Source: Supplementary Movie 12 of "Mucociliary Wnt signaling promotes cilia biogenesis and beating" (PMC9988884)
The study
The authors use Xenopus tropicalis (frog) embryos, whose skin carries multiciliated cells with beating motile cilia, to test whether Wnt signalling acts in motile cilia and what it does there. Cilia-driven gliding of whole embryos on agarose is their read-out of mucociliary function.

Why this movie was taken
It is the WNT3A condition of a set of three; companion movies show control buffer and WNT3A plus the Wnt antagonist DKK1. Wild-type embryos (stage 28) were treated with recombinant WNT3A protein for 2 h, anaesthetised in 0.02% tricaine and placed, ten per condition, on a 1% agarose gel. Single panel, greyscale, no fluorescence; the label at top left gives the treatment. The coloured dots and lines are not stains: they are tracks from manual tracking in FIJI, one per embryo, with some colours used more than once. 20 images, one per second (about 20 s in total), made into a movie at 5 frames per second. No scale bar or clock is shown.

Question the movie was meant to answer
How, and how far, do embryos move over 20 s after WNT3A treatment, for comparison with the other conditions?

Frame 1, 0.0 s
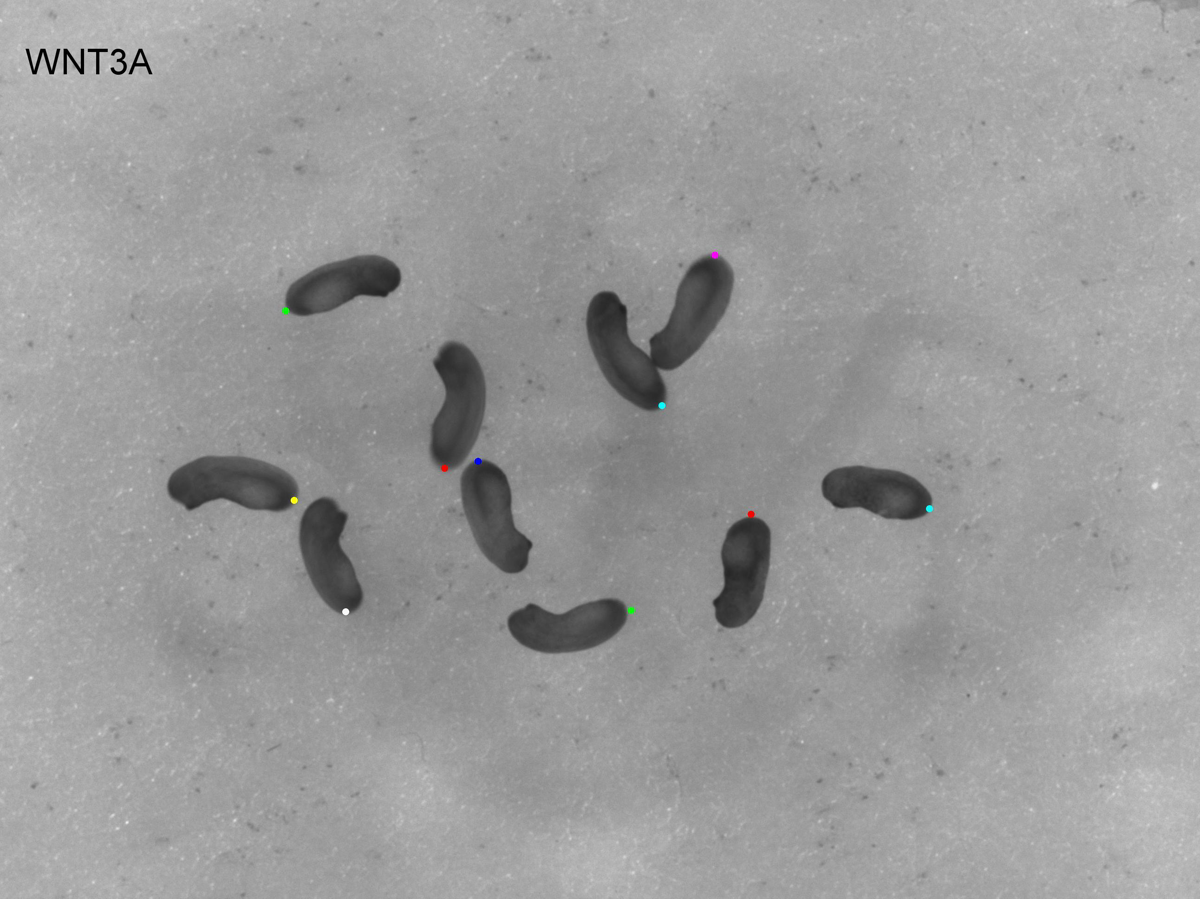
These ten tailbud-stage frog embryos each carry a mucociliary skin, in which multiciliated cells are scattered among mucus-secreting and ion-regulating cells. Other work shows that each multiciliated cell bears many motile cilia, whose dynein-driven, planar-polarised beating sweeps fluid from head to tail. The reaction to that flow pushes an embryo lying on agarose head-first; in other Xenopus work, tadpoles glided on the normal side of the body but not when turned onto a side whose skin cilia were impaired (PMC6168554). Tricaine blocks the voltage-gated sodium channels needed for nerve and muscle activity, so sustained gliding should report ciliary thrust rather than twitching.

The experiment asks whether 2 h of WNT3A changes that thrust. Such a short exposure probably acts mainly on cilia already built, although a transcriptional effect is not excluded. Gliding is an indirect measure: cilia number, beat frequency, coordination, mucus and friction could all alter it, and individual cilia are not resolved here.

The embryos lie on their sides with curved bodies, and most show the cement gland as a small ventral bump at the head. The tracking marks sit at the opposite, tail end and have no trails yet, so this is the starting position. Heads point in varied directions, which should help distinguish self-propulsion from shared drift. Two embryos already touch, head against posterior flank, so contact or sticky cement-gland mucus could hinder or redirect them.

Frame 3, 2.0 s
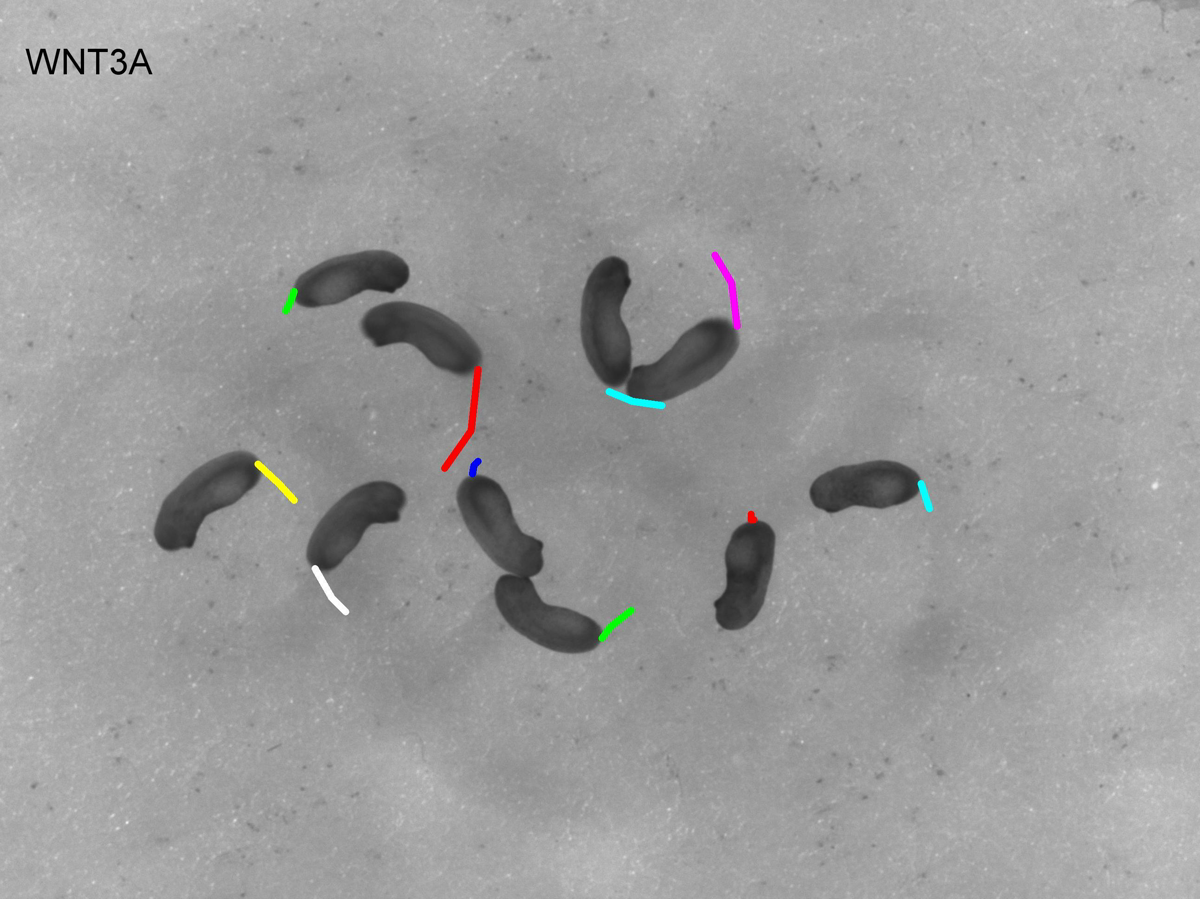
The embryos are gliding head-first within the first second, and most also turn toward their concave ventral side. Some rotate clockwise and others counterclockwise, depending on which flank they lie on, which argues against shared drift. Their bodies keep their curvature, so sustained ciliary thrust fits better than muscle twitching. The bent body, perhaps with uneven thrust or friction between back and belly, may steer them into arcs.

Speed varies widely. In two seconds one central embryo's tail travels nearly a body length, while the bodies of four others advance by about a tenth of a body length or less. Because tail marks also swing as the body turns, track length mixes rotation with translation.

In the touching pair, one head slides along its neighbour's flank to the tail tip, so contact has not locked them together. Elsewhere two heads have newly met. WNT3A-treated cilia clearly support propulsion, but whether WNT3A changed it needs the control.

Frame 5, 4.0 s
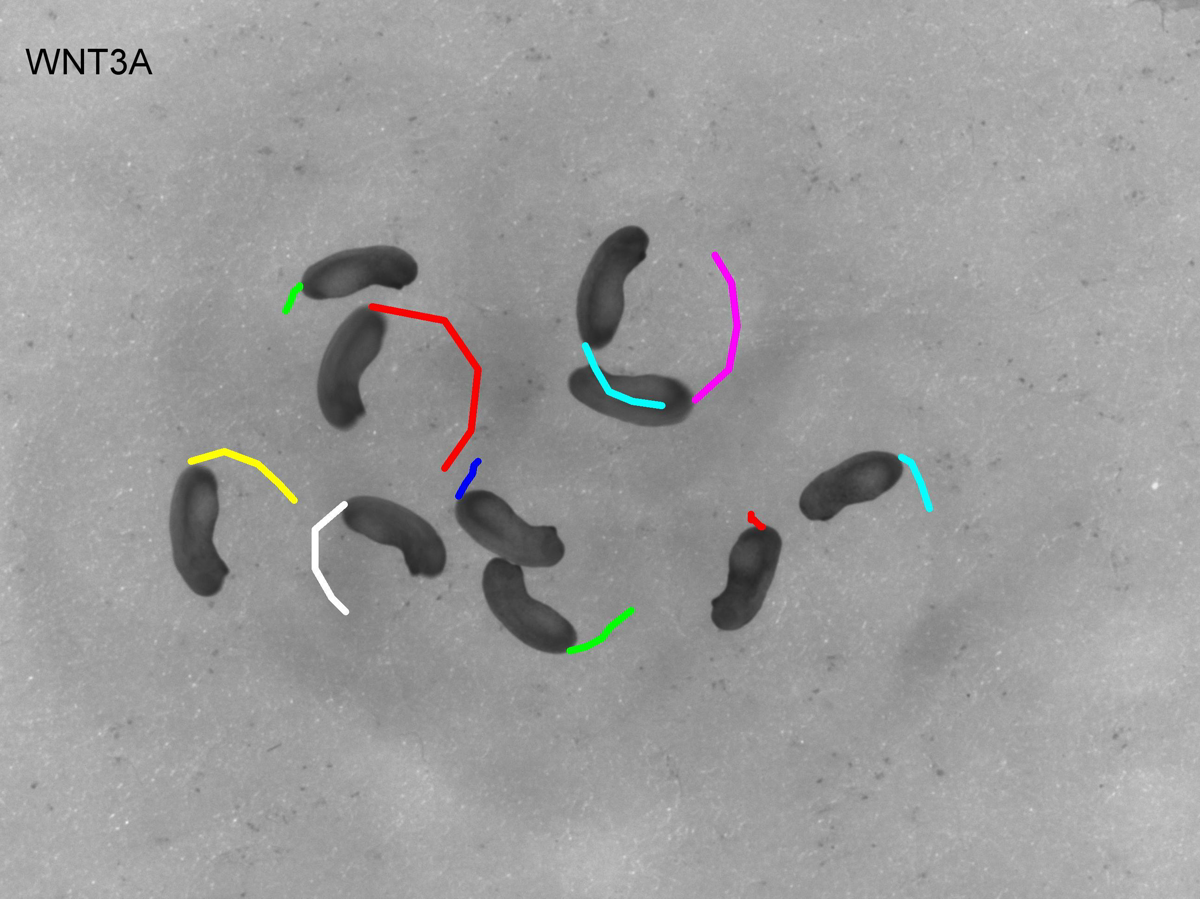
Ciliary thrust remains sustained: the fast embryos keep gliding into tight ventral-side arcs. The fastest central embryo turns about 90° in two seconds without pausing or straightening, and its neighbour nearer the tracked group's edge turns almost as far in the opposite sense. Each one-second step probably averages many ciliary beats, which would explain such smooth motion; axial muscle contraction should instead change body curvature.

Contact affects embryos differently. The upper pair slides past and has now almost or fully separated. In the lower pair, the heads slip along each other while both bodies pivot, so contact probably turns some of their thrust into rotation. Contact cannot explain every slow embryo, however: one isolated individual still barely moves, perhaps because of weaker ciliary output or greater friction. Another isolated embryo mostly swings its tail while its body advances little, so its trail overstates forward propulsion.

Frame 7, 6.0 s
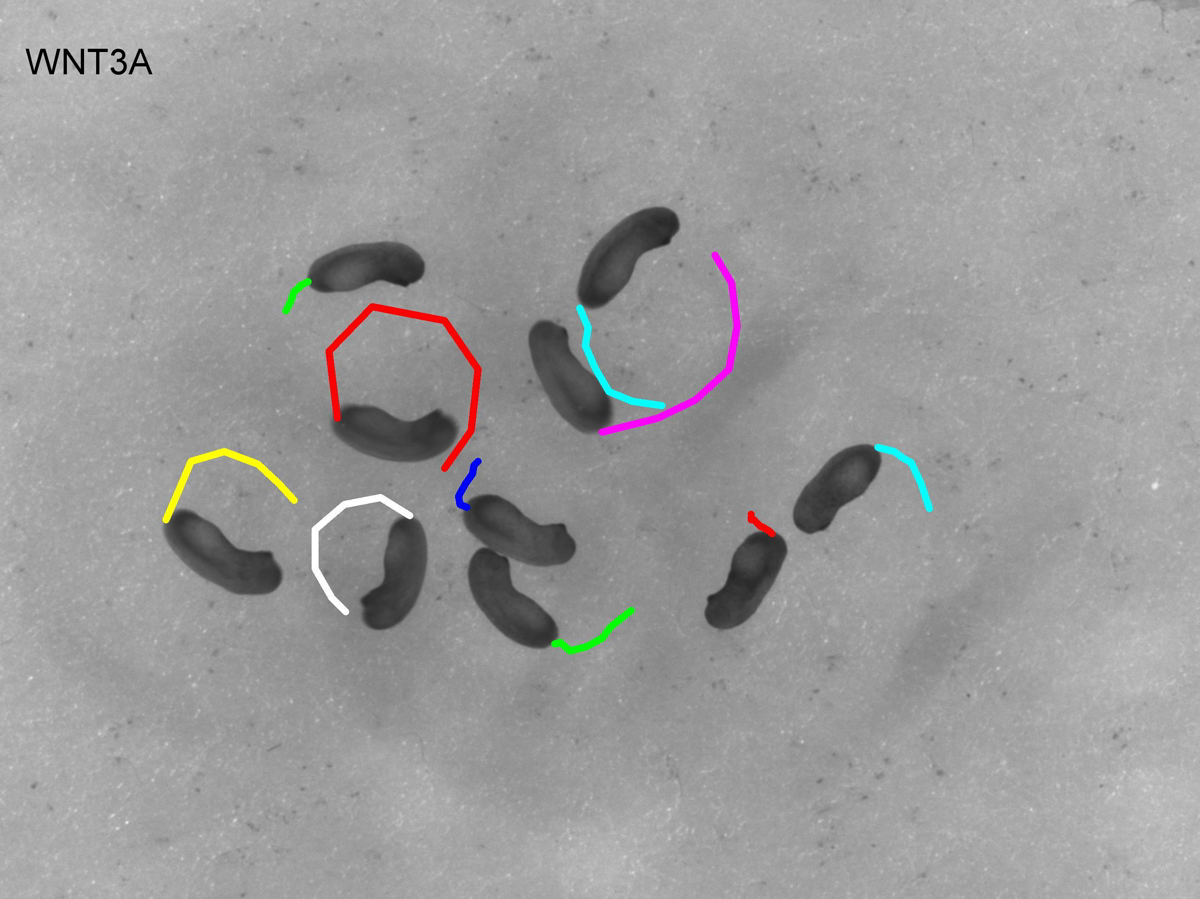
The cilia of the fast embryos are probably delivering steady thrust, since these animals keep both their speed and their turning direction. The fastest has bent its path into a nearly closed loop about one body length across: its tail still covers about half a body length each second, its body swings through roughly 50° in that time, and its head nears where the tail began. A fixed body curvature, which could set a constant steering bias, would explain this. Looping also makes start-to-end displacement a poor measure of ciliary output; path length is fairer, although tail swing still inflates it.

The upper pair is now clearly apart and both embryos keep gliding, so their contact left no lasting arrest. In the lower pair pivoting has given way to slow head-first creeping as the two slide past each other in opposite directions, so contact probably adds drag rather than only turning thrust into rotation. The isolated slow embryo mostly pivots, its body centre hardly moving. Its neighbour keeps advancing toward it at an unchanged, low speed while it turns. Body speed therefore differs more than tenfold among embryos given the same WNT3A.

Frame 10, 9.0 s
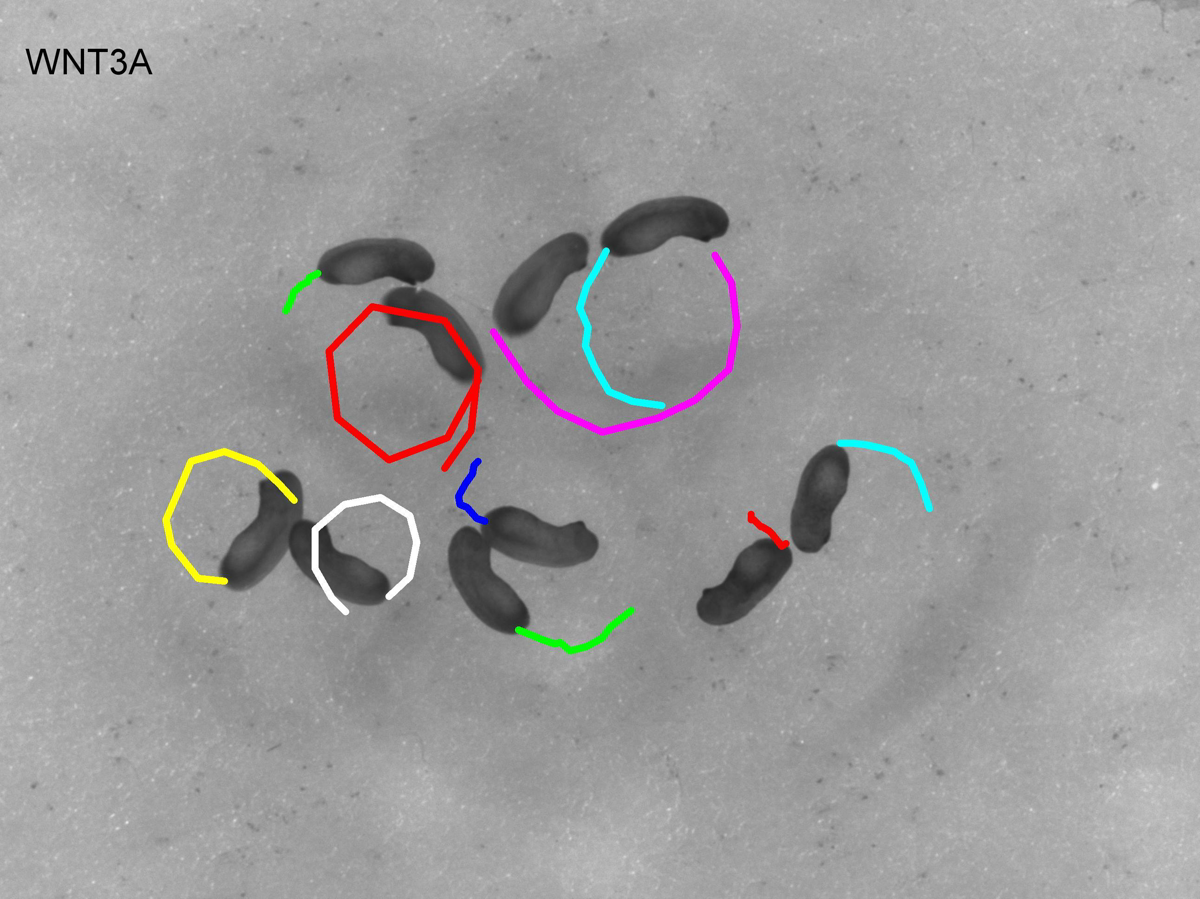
The fast embryo's cilia have now driven it through a full lap: its tail is back where it was about seven seconds ago, still covering roughly half a body length each second. Its second lap begins on nearly the same path, which fits steady thrust steered by an unchanging body shape. The slowest tails move only about a tenth as far per second, and tail swing contributes even to those tracks.

Two oppositely turning embryos meet head to head by 8 s. Both keep turning as one head slides past the other, the clockwise one slowing somewhat, so contact costs it some movement but their cilia carry both on. The lower pair still creeps past, one head now reaching its neighbour's tail end.

Faster gliders are also catching slower ones. Heads now lie beside other embryos at three sites, including the formerly isolated slow embryo, so later slowing could reflect crowding or cement-gland mucus rather than weaker beating.

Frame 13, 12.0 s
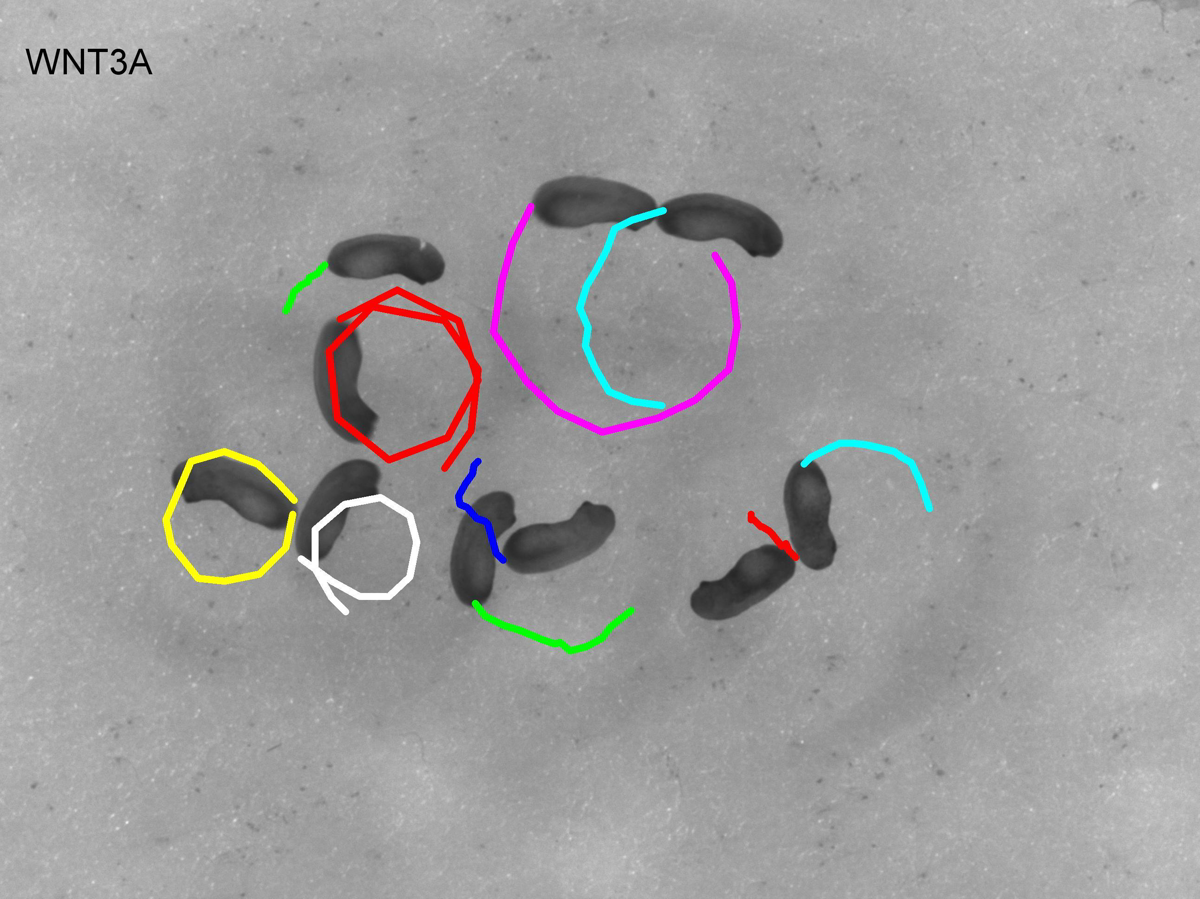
Ciliary thrust persists through close contact: the fastest embryo slides along a nearly stationary neighbour's belly side and emerges without losing speed or leaving its loop. That neighbour creeps no differently before, during and after the encounter, so contact alone cannot explain its low output. The two oppositely turning embryos have slid past each other until only a tail still brushes a flank, and their tails have nearly completed or just completed first laps in about 11–12 s, against seven for the fastest.

Loop size does not simply follow speed. The upper follower, which is less bent, traces a wider circle than the faster looping embryo, which fits steering by body shape. Its leader, though strongly bent, also turns gently, so friction or uneven thrust probably matters too.

Contact does redirect some movement. In the lower pair, one head slips past its neighbour's tail around 11 s while that neighbour pivots, so the tail's jump is mostly rotation and may be partly a push. The upper follower meets its leader's tail at about 10 s and loses some speed and turning, while the leader speeds up slightly and turns less, as if pushed from behind. Their tracks no longer report independent thrust.

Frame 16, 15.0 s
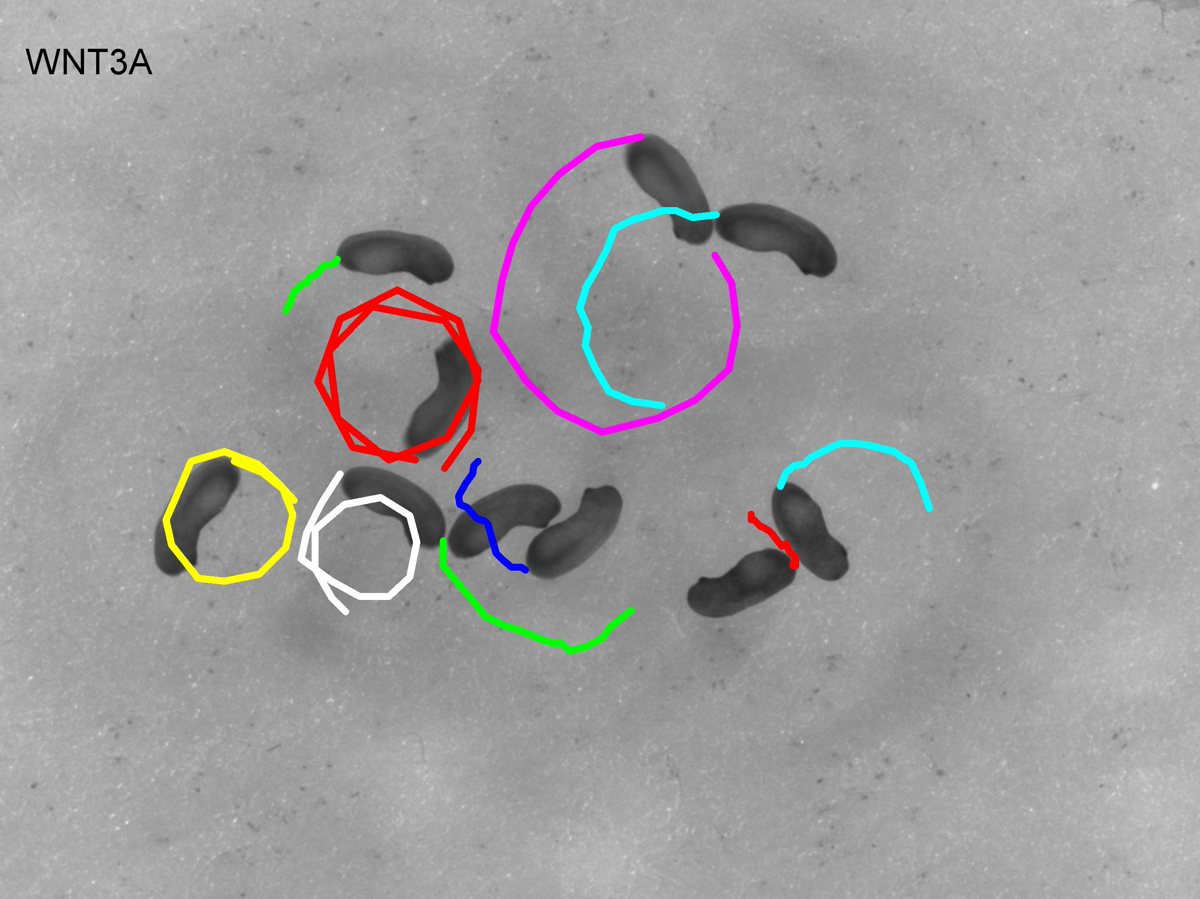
The fastest embryo's cilia hold their output through a second lap: its tail still covers about half a body length each second on nearly the same path, with no sign of fatigue or adaptation over 15 s. Its back meets that of the clockwise looping embryo around 13–14 s, yet neither visibly slows.

Contact changes direction more than speed. The clockwise looping embryo begins its second lap displaced from the first, probably because brushing its oppositely turning neighbour shifted it, and it turns less while back to back with the fastest; by 15 s its head reaches another embryo's tail. In the upper pair, the follower's head still presses on its leader's tail. The follower keeps advancing about a fifth of a body length each second, but both its speed and its turning are below their free values, while the leader's turning nearly stops and its speed stays slightly raised. The push from behind therefore straightens the leader's path for a time. The lower pair pivots almost free around 13 s, then meets again with a head at the other's flank.

The slow upper-left embryo still creeps freely. The slow right-hand one has nearly stalled, but a neighbour now slides and turns against its tail, so its low output is less clearly intrinsic.

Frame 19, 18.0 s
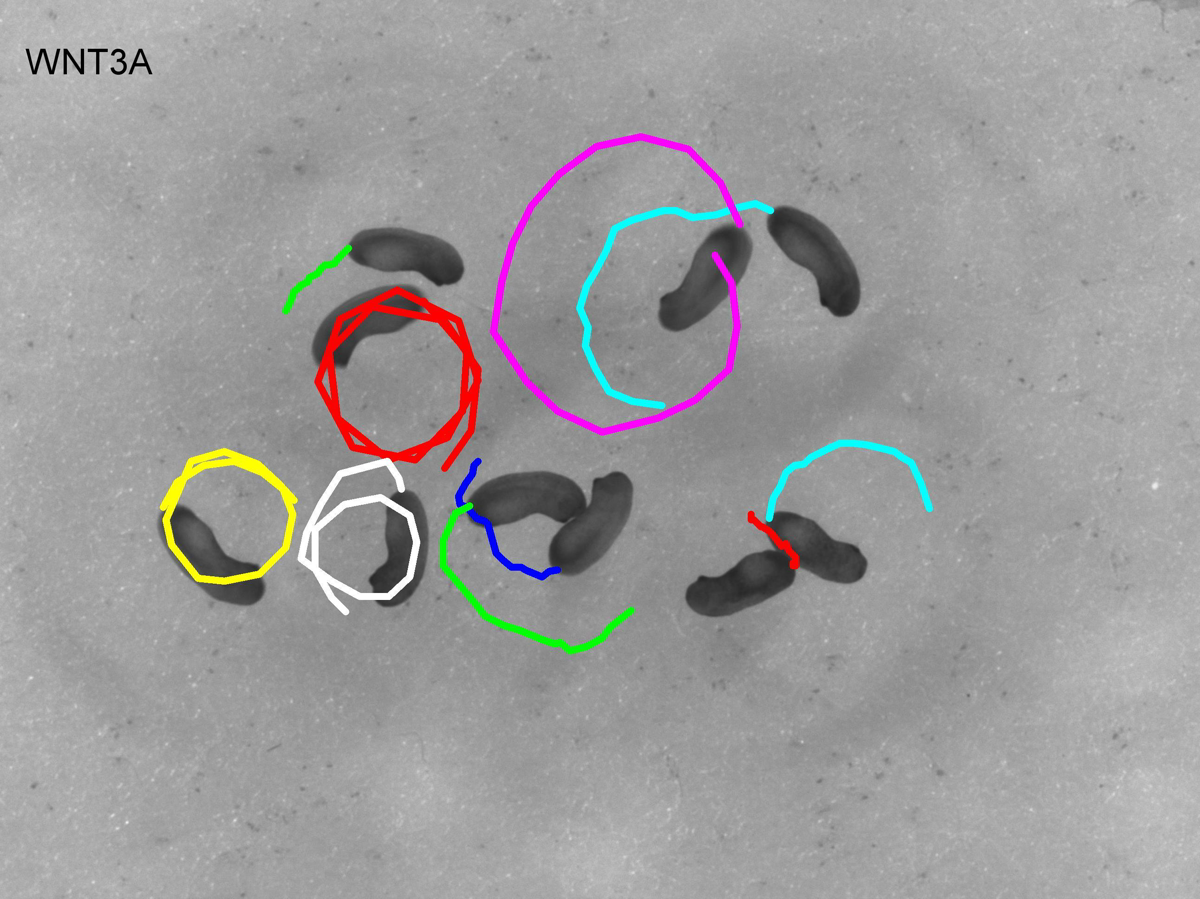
The fastest embryo's ciliary thrust persists: it continues its third lap along the belly side of the slow upper-left embryo without an obvious slowdown. The oppositely turning embryo at the group's left edge also retraces its first loop.

Output is not constant in every animal, though. The clockwise looping embryo swings clear of its neighbour's tail by 16 s, then slows to less than half its earlier speed and loses most of its turning, although no contact is visible. Cement-gland mucus sticking to the agarose, greater local friction or a drop in ciliary drive could explain this; its body shape stays much the same, so muscle activity is unlikely.

The upper follower shows the reverse. Its head comes free by 16 s, and it regains the speed and turning it had before contact, completing about one lap in 18 s. Its earlier slowing was therefore contact, not lost beating. The leader, no longer pushed, first resumes turning and then loses speed, though this later slowing goes below its speed before contact and so is not explained by the lost push alone.

In the lower pair one head now presses against the other's flank. On the right, the turning embryo slides its flank along the stalled embryo's tail at the same slow speed and turning rate as before they met, so this contact hardly hinders it.

